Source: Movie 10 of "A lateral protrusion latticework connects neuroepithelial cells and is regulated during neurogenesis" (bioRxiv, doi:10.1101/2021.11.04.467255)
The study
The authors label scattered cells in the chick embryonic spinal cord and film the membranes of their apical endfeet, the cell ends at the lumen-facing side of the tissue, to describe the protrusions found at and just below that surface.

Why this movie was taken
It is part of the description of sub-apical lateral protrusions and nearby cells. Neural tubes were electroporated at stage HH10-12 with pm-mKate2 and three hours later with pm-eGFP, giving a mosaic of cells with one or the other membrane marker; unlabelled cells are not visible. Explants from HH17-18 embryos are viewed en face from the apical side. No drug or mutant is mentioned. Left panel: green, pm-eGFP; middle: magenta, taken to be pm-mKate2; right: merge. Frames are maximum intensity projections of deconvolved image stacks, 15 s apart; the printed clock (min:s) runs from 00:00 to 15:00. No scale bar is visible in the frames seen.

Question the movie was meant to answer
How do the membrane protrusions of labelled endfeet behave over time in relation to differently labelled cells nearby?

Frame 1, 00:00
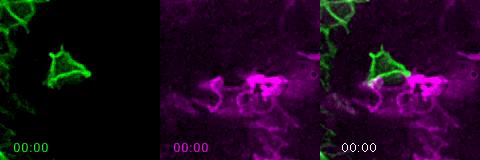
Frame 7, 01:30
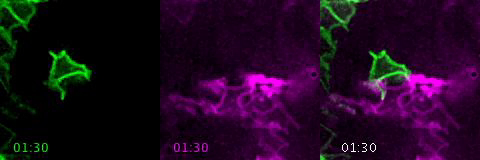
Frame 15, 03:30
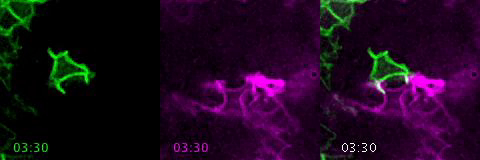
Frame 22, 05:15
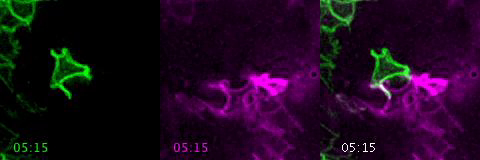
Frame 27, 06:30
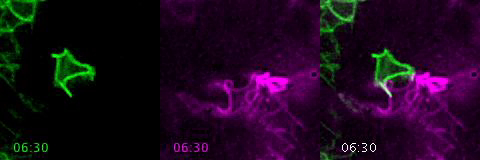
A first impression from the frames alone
A neighbouring pm-mKate2 endfoot appears to shrink progressively and disappear. Seen: an open oval outline at 00:00 becomes tall and narrow by about 03:45. It is a small ring by 05:15, a slanted slit-like loop by 06:15-07:15, a faint loop at 11:30-12:15, and no longer a clear closed outline by about 13:15. The notes never mention it. Established: endfeet constrict apically, and newborn neurons in chick spinal cord can lose their apical end by abscission or delamination. Inference: this could be an endfoot closing next to the probing cell, which might explain the shift of nearby membranes and the changed shape of the eGFP endfoot. It could also be a pulsed constriction, or the outline leaving the projected depth.

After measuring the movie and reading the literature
One membrane loop narrows; cell-end loss unproven
One loop of labelled membrane in one movie narrows from about 1.9 to 1.1 micrometres over roughly ten minutes, but the movie cannot show whether it is the end of a cell closing or a space between moving folds, and its final disappearance cannot be separated from blur and video compression.

The decisive tests, an unprojected stack with junction and neuronal markers, cannot be run here. What can be said rests on one loop in one movie.

The first reader saw a small magenta outline shrink and vanish, and suggested an endfoot closing. The narrowing is real. The basin inside the loop falls from a median of 33 px2 to about 8 by f36-40, and its shortest wall-to-wall distance from about 1.9 to 1.1 um (scale inferred from Fig 4C). The trend survives heavier smoothing, exceeds anything in background or the adjacent hazy area, and is not due to drift or repeated frames. It is not steady: between about 01:15 and 04:45 the loop stops narrowing while finger-like strips form its right wall.

The disappearance is not established. After about 10 min the basin sits on a compression block corner in 16 of 21 frames. Elsewhere 5% of minima do so, so the codec is a contributor rather than a full explanation. With heavier smoothing the loop is mostly undetectable by then. Real closure, fading and blur all predict that.

Identity is open. I first argued that the dark interior excluded a labelled endfoot. Tested, this failed: the loop's fill index is 0.29, like two labelled green endfeet in the same movie (0.31, 0.29). Its area, about 2 um2, also fits newborn-neuron endfeet in Fig 8D. For a fold or protrusion gap speak the mobile strips in the wall, the uneven course, and Fig 3E, where protrusions of two cells enclose a ring-like gap that opens within minutes. I put that reading at about 40%, a narrowing labelled endfoot at 25%, an unlabelled endfoot at 20% and loss of depth or fading at 15%.

Cause is untested. Loop area follows the gap between neighbouring membranes (rho 0.70), but frame-to-frame changes do not (0.15, n.s.). Whether the loop moves its neighbours or the reverse cannot be told.

None of five other movies gives a measured repeat. Rings in Movies 9, 12 and 20 look related by eye only.

Fig 4C prints three stills of this field without comment on the loop. Live pulsatile apical constriction in chick neuroepithelium (PMC10570144) and constriction before neuronal delamination (PMC5945229; PMC5653239) are known. What remains new is one unmarked narrowing loop, so interest is low.

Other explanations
1. Small LABELLED endfoot narrowing, by pulsed constriction or before delamination (about 25%; delamination itself about 10%). For: fill index and area both fit; small endfeet of 1-2.5 um are described as characteristic of delaminating chick cells. Against: strips in the wall; non-steady course; no marker, remnant or clean end. Pulsing is published, but no full cycle is seen in 15 min.

2. UNLABELLED small endfoot ringed by labelled neighbours (about 20%). For: interior (median minimum 43) nearer background (28) than the adjacent labelled area (86). Against: same fill as labelled green endfeet; no junction marker.

3. Outline leaving the imaged depth or fading (about 15%). For: nominal stack of only 10 sections of 0.5 um; local magenta mean falls; loss of detection at sigma 1.5. Against: sharpness stable, and the walls approach each other.

Blur and codec blocks affect the end stage under every rival. Claim that loop closure shifts the neighbours or reshapes the eGFP cell: untested; the direction could be the reverse.

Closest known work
Nearest: PMC8995095 (opened), the published source: same movie, moving lateral protrusions around neighbours, smaller Tuj1+ endfeet in fixed tissue. Left as new: only the unmarked narrowing of one loop.

PMC10570144 (opened): live chick neuroepithelium, pulsatile apical constriction in mitotic and interphase cells. Differs: identified cells, many of them, apical surface traced.

PMC5945229 (opened): prospective chick neurons reduce apical area before N-cadherin falls; marked cells at fixed times over hours.

PMC5653239 (opened): delaminating chick cells, apical diameter 1-2.5 um, actomyosin constriction and abscission, marked cells.

PMC7252506 (search summary only): cilium remodelling in chick neurons after apical abscission.

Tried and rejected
Repeated frames, background-level basins and choice of smoothing: rejected as causes of the narrowing. Whole-field drift: too small and cannot narrow a loop.

Claims of my own withdrawn: (a) dark interior rules out a labelled endfoot - refuted by; (b) loop smaller than almost all endfeet - true for the diameters of Supp Fig 1A if width alone is used, but its area fits Fig 8D; (c) codec block corner explains the ending - only partly, as 5% of minima elsewhere sit on corners; (d) squeezing by neighbours as cause - only a slow correlation.

Movie 12 as measured repeat: chord 14.5-18.5 px, rho -0.29, area measure leaky, so not claimed. Lens and right-compartment basins were too leaky to serve as area controls.

